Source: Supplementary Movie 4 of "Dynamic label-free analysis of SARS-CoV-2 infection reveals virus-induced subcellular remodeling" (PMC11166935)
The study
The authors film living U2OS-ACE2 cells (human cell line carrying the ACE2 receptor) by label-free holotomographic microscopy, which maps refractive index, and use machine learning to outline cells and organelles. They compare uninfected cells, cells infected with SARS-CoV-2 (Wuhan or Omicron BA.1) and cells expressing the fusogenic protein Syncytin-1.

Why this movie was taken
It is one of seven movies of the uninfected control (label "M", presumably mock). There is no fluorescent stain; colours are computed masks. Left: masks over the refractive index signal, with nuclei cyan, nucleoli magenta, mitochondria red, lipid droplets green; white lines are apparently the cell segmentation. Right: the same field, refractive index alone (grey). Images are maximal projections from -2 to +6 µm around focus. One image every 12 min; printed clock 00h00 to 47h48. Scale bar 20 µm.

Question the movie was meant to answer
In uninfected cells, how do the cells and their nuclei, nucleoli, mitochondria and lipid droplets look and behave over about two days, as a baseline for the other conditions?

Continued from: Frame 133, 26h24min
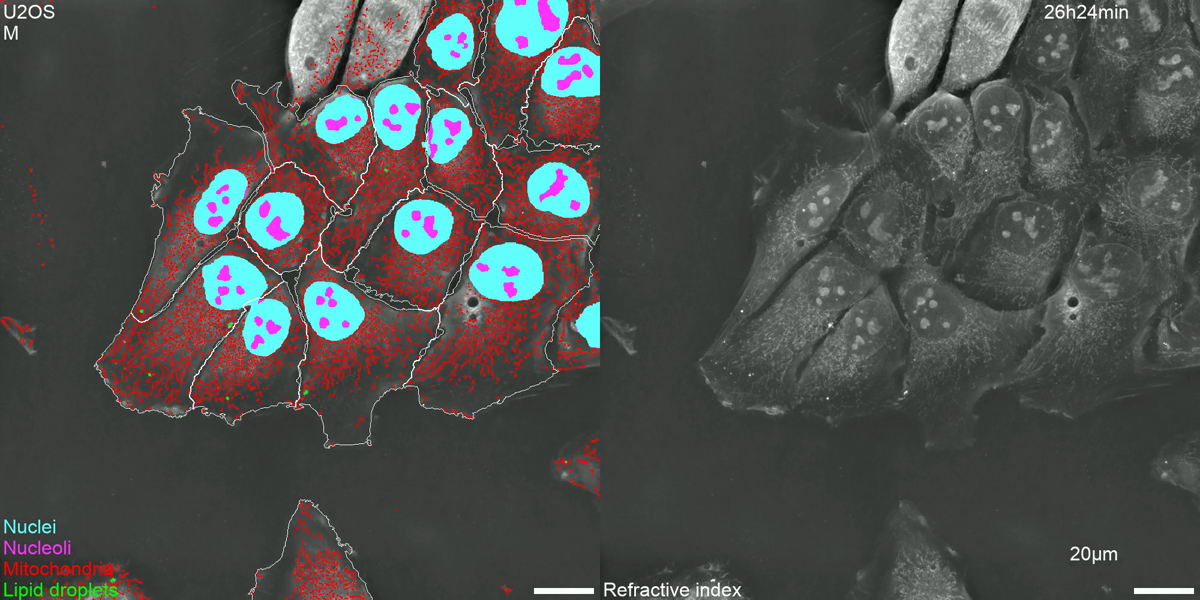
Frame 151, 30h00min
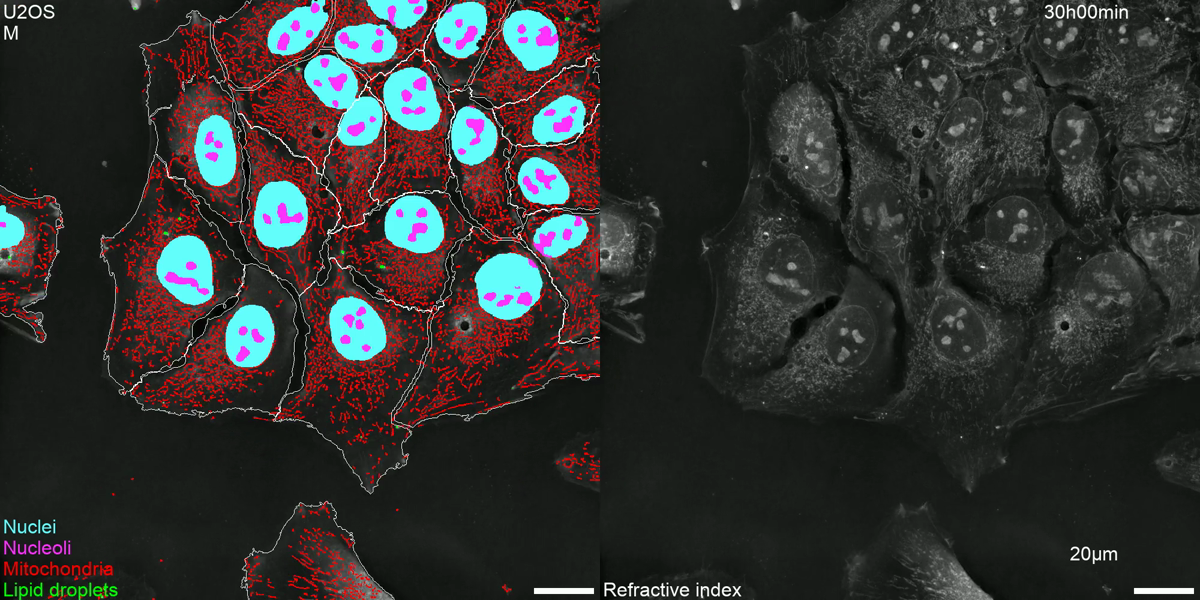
Division continues, now in a wave along the upper and right side of the colony. The left sister at the top carries a metaphase plate at 26h36 and is two bodies with separate chromosome masses at 26h48, its vacuole passing into the lower one; the right sister has already divided, and a small nucleolated daughter is flat by 27h12. Both pairs are flat by 27h36.

The right-hand neighbour's nucleoli are gone at 27h00 while the cell is still flat, as in late prophase; a plate follows at 27h12, a furrow between two chromosome bands at 27h24 and two small nucleolated nuclei by 28h12. Two more cells follow along the upper-right side. One is rounded at 27h48, shows a plate at 28h00 and two bodies at 28h12; the other contracts at 28h00, carries a chromosome band at 28h24 and by 29h00 has become flat cells with re-forming nuclei. By contrast, the lower-right cell's nucleolar mask shrinks at 28h48 while the cell stays flat and its nucleoli stay faintly visible, so this is poor detection, not prophase.

The earlier lower-left daughters move apart and a cleft opens between them, confirming they were only crowded. The lower-middle cell advances its protrusion about 13 µm, its nucleus following. Droplets remain few, and the lower-right vacuole persists harmlessly.

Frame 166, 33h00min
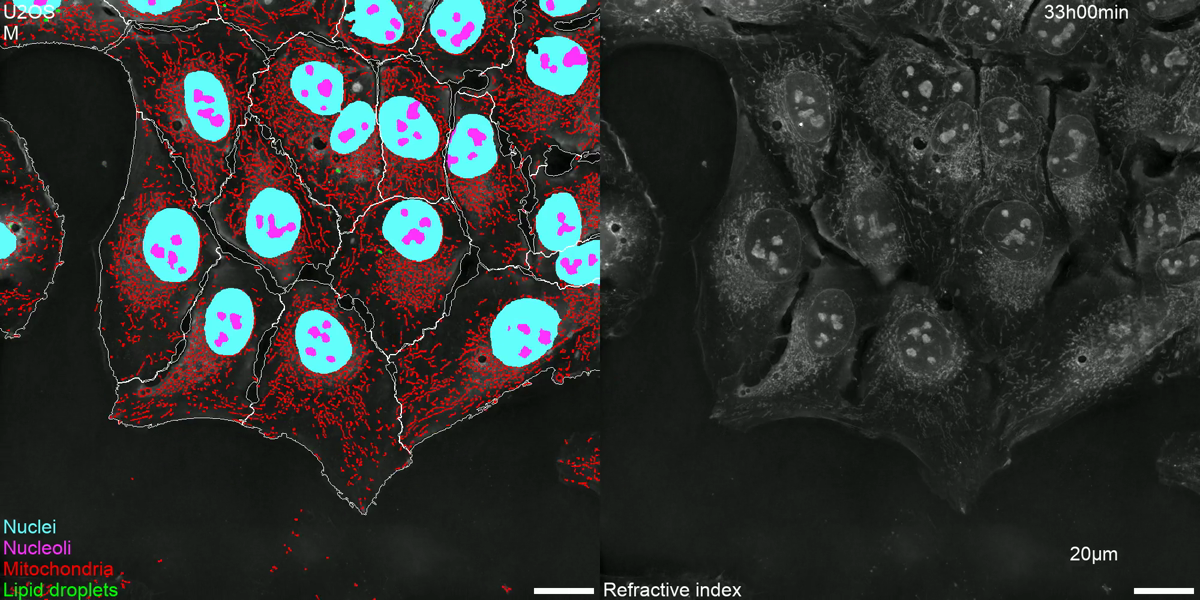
The colony now mostly remodels its contacts, and no cell fully in view divides. Around the central cell, gaps open and close like shifting tension between neighbours: its lower margin pulls away by 31h00, contact there is partly restored by 31h36, and an opening then appears on its right as a thick corner draws in. This probably reflects local actomyosin contraction followed by lamellar respreading. The lower-right cell carries its nucleus about 17 µm outward as it stretches along the free edge, where filamentous mitochondria lie along its long axis, probably on microtubules.

At the upper-left border, a very dense, round cell at 31h36 elongates by 32h00 and is replaced by a broad, flat sheet with partial nuclei by 33h00. This is probably another division, though the field edge hides chromosomes and cytokinesis.

The left neighbour fans out a lamella. The isolated lower cell does not walk out of view: between 32h12 and 32h24 it suddenly contracts into a dense body at the field edge, leaving thin fibres on the substrate, and is gone by 32h36. Mitotic rounding is likely, but its outcome is hidden. The lower-right nucleus's brief notch at 31h36 is segmentation error, since its smooth outline returns. Its cell's vacuole persists.

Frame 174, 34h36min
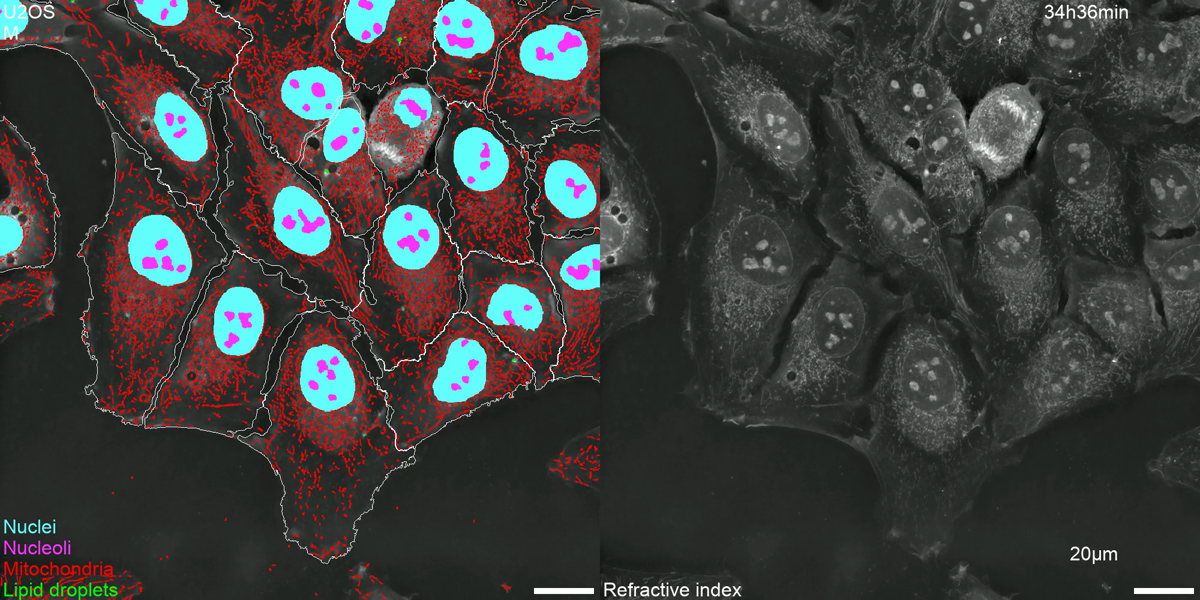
Two cells divide, together showing most of mitosis. The lower-right cell is flat with nucleoli at 33h12, fully rounded by 33h24, carries a plate-like chromosome band at 33h36 and is furrowed into two bodies by 33h48, each with a dense chromosome mass. At 34h00 the daughters are already respreading, still joined by a narrow bridge. By 34h24 they are flat and separately outlined, refilling the space their mother vacated; nucleoli register in both new nuclei by 34h36. The mother's vacuole is not clear in either daughter.

The crowded upper cell carries a metaphase plate at 34h24, and by 34h36 its sister chromatids have separated into two parallel masses, before any furrow: anaphase. The masks wrongly call this chromatin nucleus and nucleolus. Wedged between neighbours, it rounds less completely than the free-edge cell. Punctate mitochondrial signal registers throughout it, supporting excess thickness and density as the reason for absent masks in rounder cells.

The lower-middle cell advances its protrusion about 16 µm into free space, its nucleus following by about 12 µm. Lipid droplets remain few.

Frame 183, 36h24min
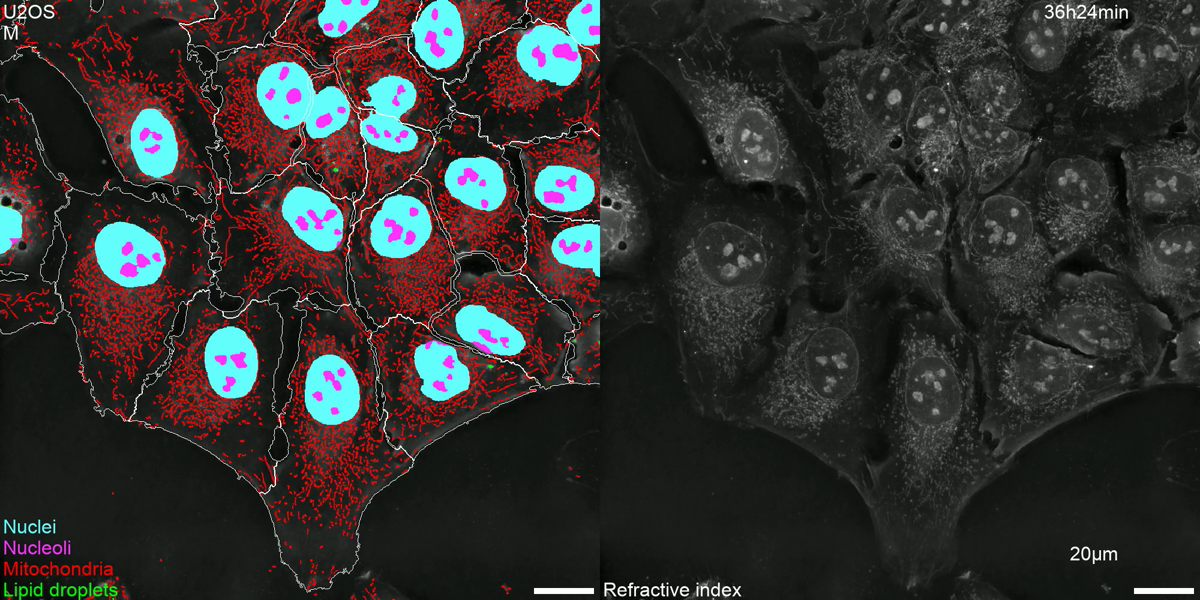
The upper cell completes the mitosis caught in anaphase and its daughters rebuild interphase nuclei. By 34h48 two bodies have separated, the lower already spreading while the upper is still compact; by 35h12 both are flat. Their small nuclei lack a nucleolar mask at 35h12 but contain several small nucleoli by 35h36, about an hour after anaphase, and then enlarge. This probably reflects resumed rRNA synthesis and nuclear import, although detection sensitivity affects the apparent delay. The daughters' nuclei touch by 36h24 with an outline between them, so crowding explains this better than fusion. The tiny extra nucleus masked nearby at 36h00 is transient, hence a segmentation error.

The central cell broadens from a narrow diagonal shape, spreading a lamella toward its left neighbours. At 35h12 the sheet is nearly free of mitochondria; long filaments then extend into it by 35h36, suggesting that membrane protrusion comes first and microtubule-based transport follows. The left neighbour shifts outward about 10 µm and meets the cell at the field edge.

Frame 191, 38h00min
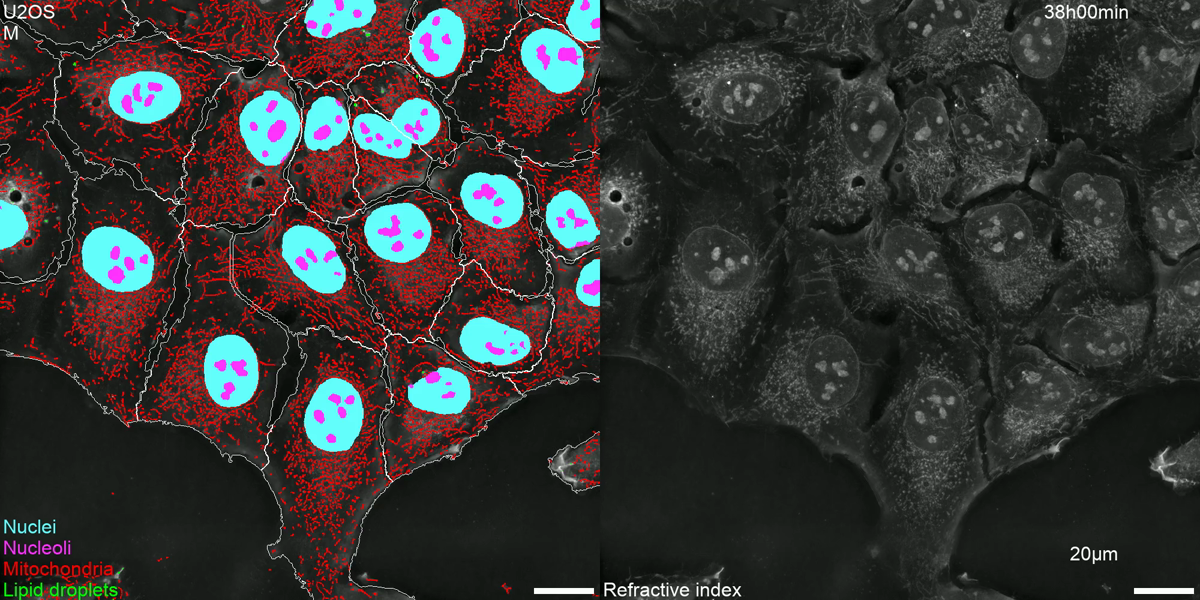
The colony closes its gaps by spreading and reorienting cells, and no fully visible cell enters mitosis. The upper-left cell repolarises: between 36h36 and 37h00 its oval nucleus swings from upright to sideways, then travels about 16 µm away from the cell below, mostly after 37h12. Its rear margin draws in, while its flattening body and neighbours narrow the large opening beside it to a slit by 37h48 and almost seal it by 38h00. Cytoskeletal forces acting on the nucleus, through microtubule motors or actin, probably drive both the turn and the displacement.

The central cell's lamella seals the opening toward its lower-left neighbour by 37h48, with long mitochondria now running through it. One lower-right daughter spreads over the gap above it by 37h00. Her sister's ragged nuclear mask becomes smoother by 38h00, so masking error is likelier than nuclear damage.

The lower-middle cell keeps advancing, its nucleus following by about 8 µm. The upper daughters' nuclei remain crowded. The round vacuole beside them, inherited through the 26h48 division, persists without harm to its cell.

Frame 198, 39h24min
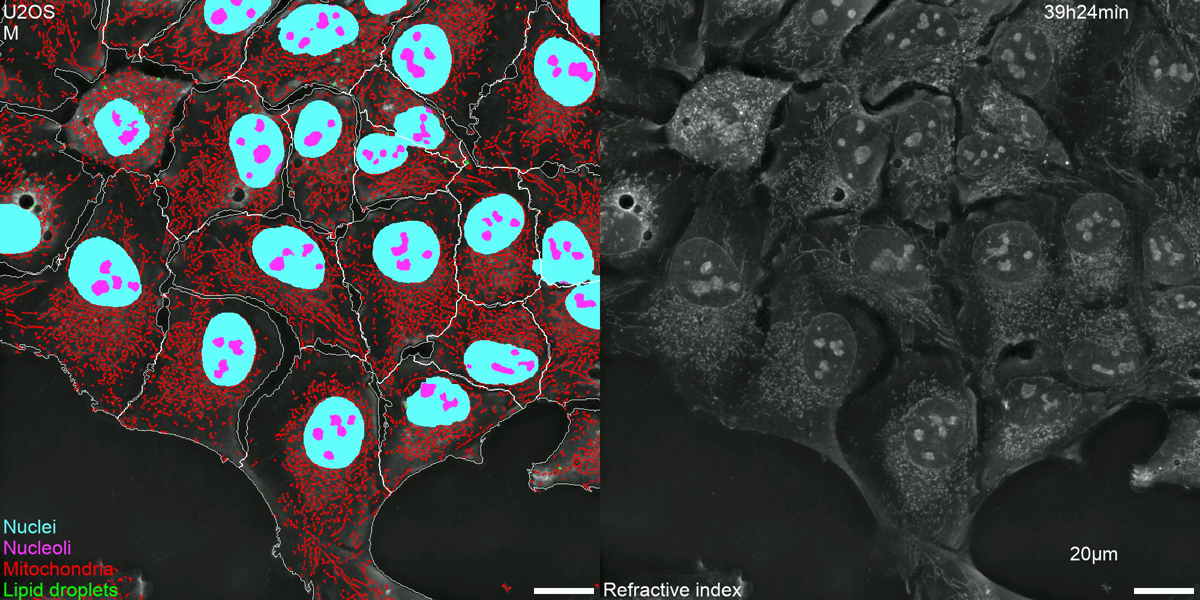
The upper-left cell, which had just moved and flattened, now contracts, probably to enter mitosis. It draws in gradually from about 38h24, then becomes markedly smaller and denser by 39h24, trailing thin strands that are probably retraction fibres. Its nucleus is still masked, with nucleolar signal, and no chromosome plate is visible, so prophase fits but ordinary retraction remains possible.

At the lower centre, the seal reported at 37h48 proves temporary. A hole opens where the central cell meets its two lower neighbours, grows by 38h24, then splits and shifts as both neighbours push thin lamellae into it. The lower-middle cell's reaches most of the space by 39h00, and the lower-left cell answers with a broad, curved lamella by 39h24, leaving a narrow arc between them. Both sheets are still nearly free of mitochondria, again consistent with membrane advancing before organelles.

One upper daughter also spreads rightward, and long mitochondria extend along this front from 38h48 as the opening beside it closes. A new gap appears above the daughters, probably because tension redistributes. Their adjoining nuclei stay in separately outlined cells.

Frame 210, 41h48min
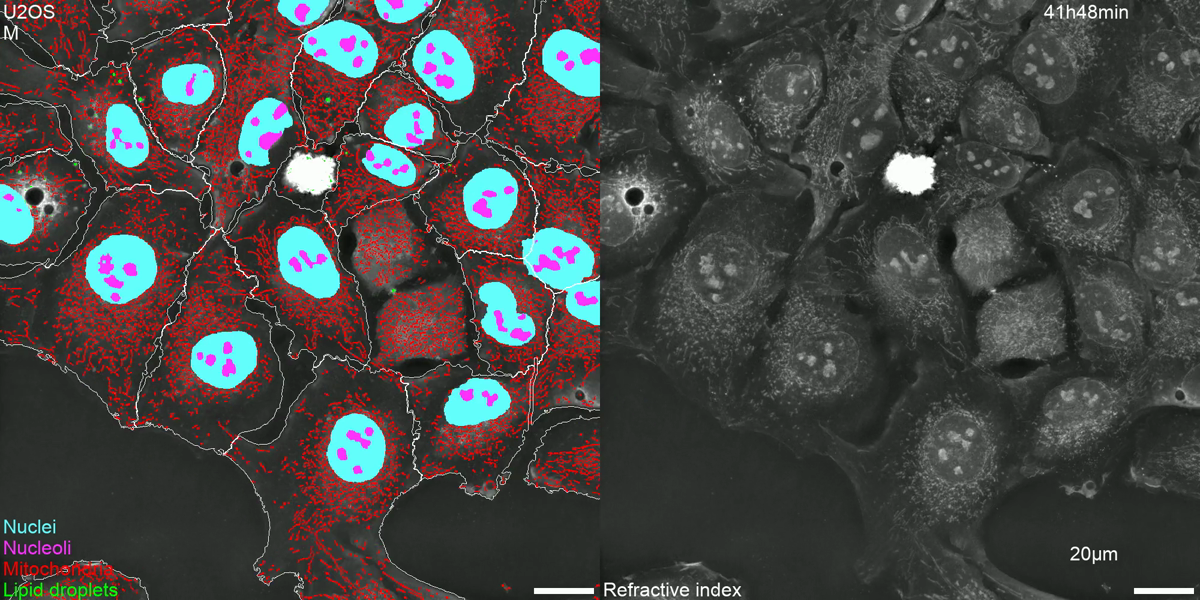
One crowded upper cell probably dies, the first likely death in view, while two others divide. The dying cell, wedged left of the paired upper daughters, is still spread at 39h24. It draws in with small low-index pockets around its nucleus at 39h36, and is ragged and dense at 40h00 and blebbed at 40h12. By 40h24 it is a knobbly ball, much denser than any mitotic cell here. It shows no chromosome plate and neither divides nor respreads by 41h48, so apoptosis-like shrinkage within about an hour fits better than mitosis, though no death marker confirms this. Droplet mask on its rim probably marks blebs. Loss of one cell without virus belongs in the baseline.

The upper-left cell's contraction was mitotic: two bodies joined by a thin bridge lie in its place at 39h48, and flat daughters with small nucleolated nuclei by 40h12. The central cell's right neighbour, flat at 41h00, has contracted by 41h12, carries a metaphase plate at 41h24, furrows around two chromosome bands at 41h36 and is two compact daughters by 41h48; the dense spot between them may be the midbody. Their missing nuclear masks fit incomplete nuclear reassembly, and gaps around them reflect mitotic retraction.

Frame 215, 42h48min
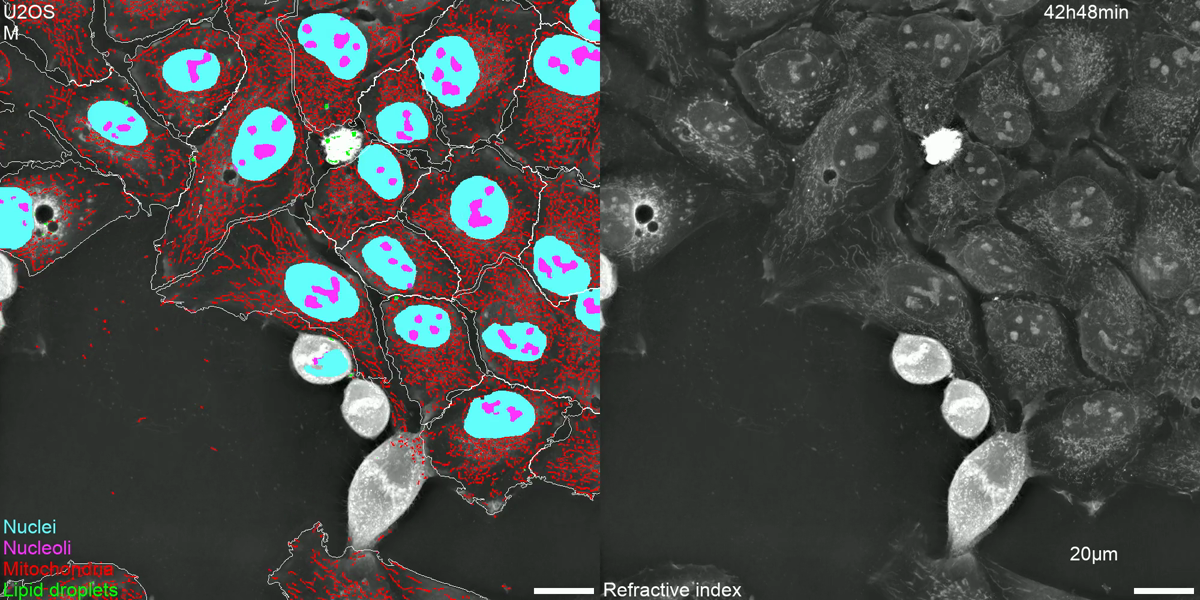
The colony's lower front retracts almost at once, because three neighbours enter mitosis together. All three are flat with nucleolated nuclei at 42h00. By 42h12 the leftmost has torn free as a dense teardrop, and two dense bodies at the field edge by 42h36 suggest it divided. The middle one pulls in by 42h12, is round with a metaphase-like pattern at 42h24, and by 42h48 is two compact daughters, each with its own chromosome mass. Traced back, these two are sisters born at 23h24, so they divide within about a quarter of an hour of each other after some 19 hours. The lower-middle cell contracts last: it still has a masked nucleus at 42h36 and carries a clear chromosome plate at 42h48, so it is in metaphase.

The newly exposed central cell and its upper neighbour extend lamellae into the free space, and long mitochondria align along them. The pair that had just divided flattens, with nuclei registering at 42h00 and nucleoli soon after, supporting nuclear reassembly. The dense upper ball, about 14 µm across at 41h48 and 11 µm at 42h48, does not respread, strengthening the case for death.

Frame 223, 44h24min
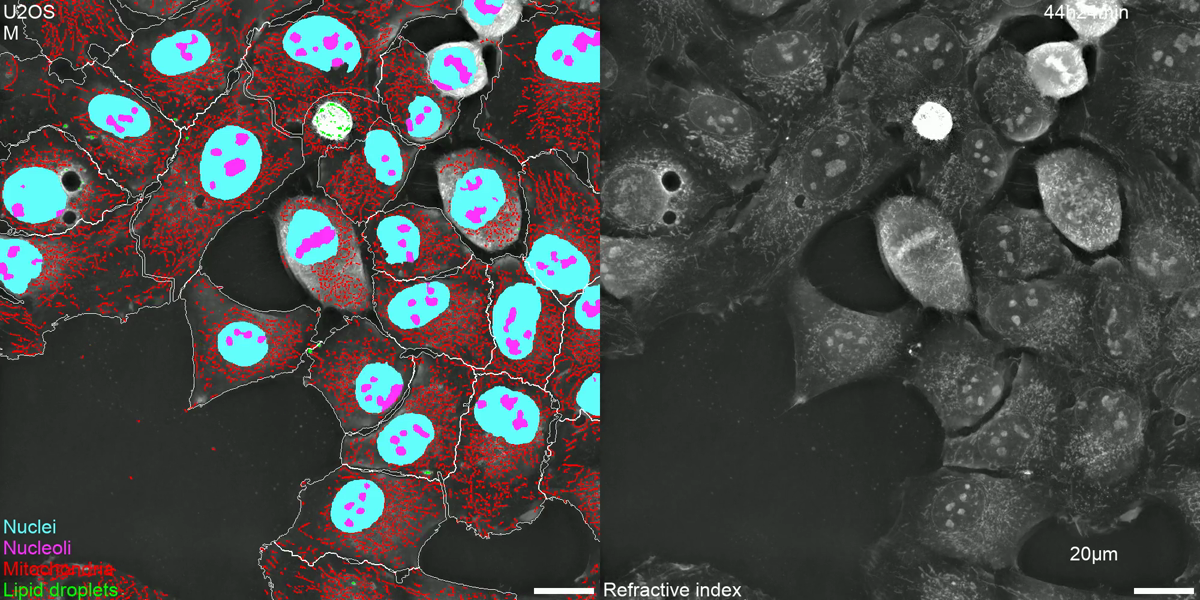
The mitotic wave restores the lower front, then moves inward and upward. The lower-middle cell passes from metaphase to division: at 43h00 it has become two touching bodies, each with a dense chromosome band. The neighbouring pair is already elongating. By 43h36 all four daughters have masked nuclei, the first ones with nucleoli, and by 43h48 they are flat and filled with mitochondrial signal, so rebuilding takes under an hour. A dense speck persisting between the first pair is probably a midbody remnant.

The central cell then enters mitosis. Its nucleolar signal shrinks at 43h48 while it is still flat, suggesting nucleolar disassembly in prophase; it has contracted by 44h12 and carries a metaphase plate by 44h24. Its retracting lamella opens a large gap. An upper-right cell goes from flat at 43h48 to metaphase-like at 44h12 and two daughters at 44h24. The central cell's upper-right neighbour is flat with nucleoli at 44h12 but contracted at 44h24, with no nuclear rim and only granular chromatin, probably prometaphase; the nucleolar label on it is likely condensing chromosomes. It and the upper-right cell are sisters born at 22h48, again entering mitosis nearly together.

The dense upper ball never respreads, consistent with death.

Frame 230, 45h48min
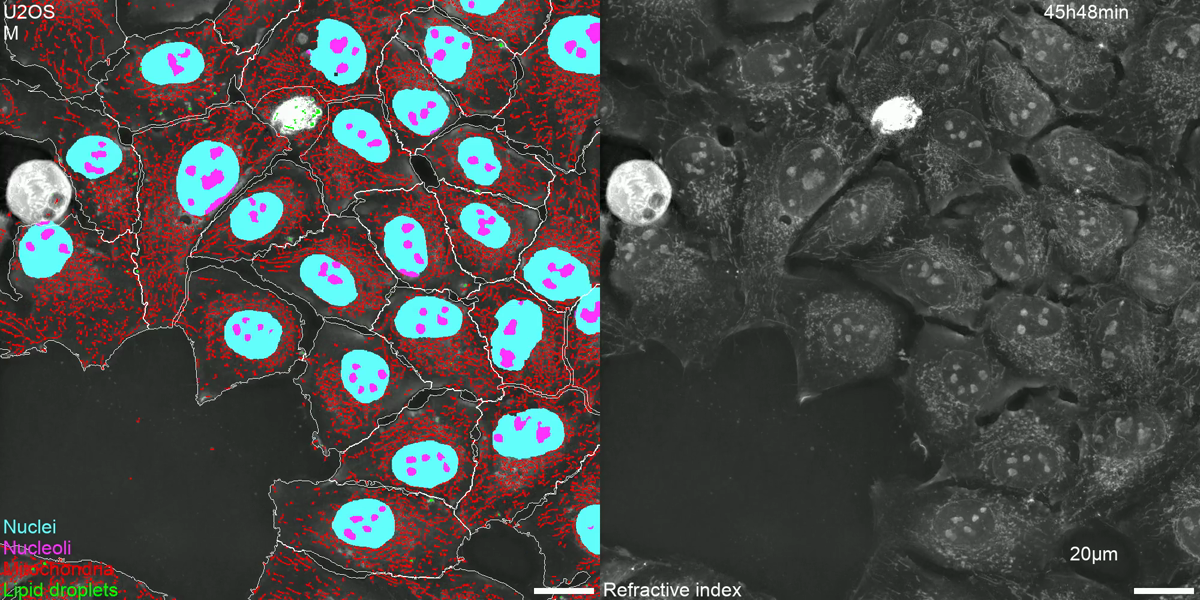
The mitotic wave ends with new daughters refilling the colony's interior. The central cell passes from metaphase to two spreading daughters by 44h36; compact nuclei register by 44h48 and nucleoli by 45h12, when the left daughter has closed most of the large opening. The upper-right neighbour was indeed entering mitosis: it carries a metaphase plate at 44h36 and, by 44h48, is two daughters joined by a thin bridge. Both are flat and nucleolated by 45h48. The droplet-masked speck between them is more likely midbody material than stored fat.

The vacuolated cell at the left edge has lost compact nucleoli while still flat at 44h24 and rounds by 44h48. A chromosome plate, crooked at first, is visible from 45h00 to 45h36, and at 45h48 the cell is still a sphere without a furrow, its chromatin now in comb-like strands. It is therefore in mitosis, not dying, but it has been round for an hour, whereas neighbours divide 12 to 36 min after contracting. Slow chromosome alignment probably delays it; its two vacuoles remain visible beside the plate.

The dense upper ball becomes irregular and shifts about 14 µm without respreading, probably a corpse carried by moving neighbours.

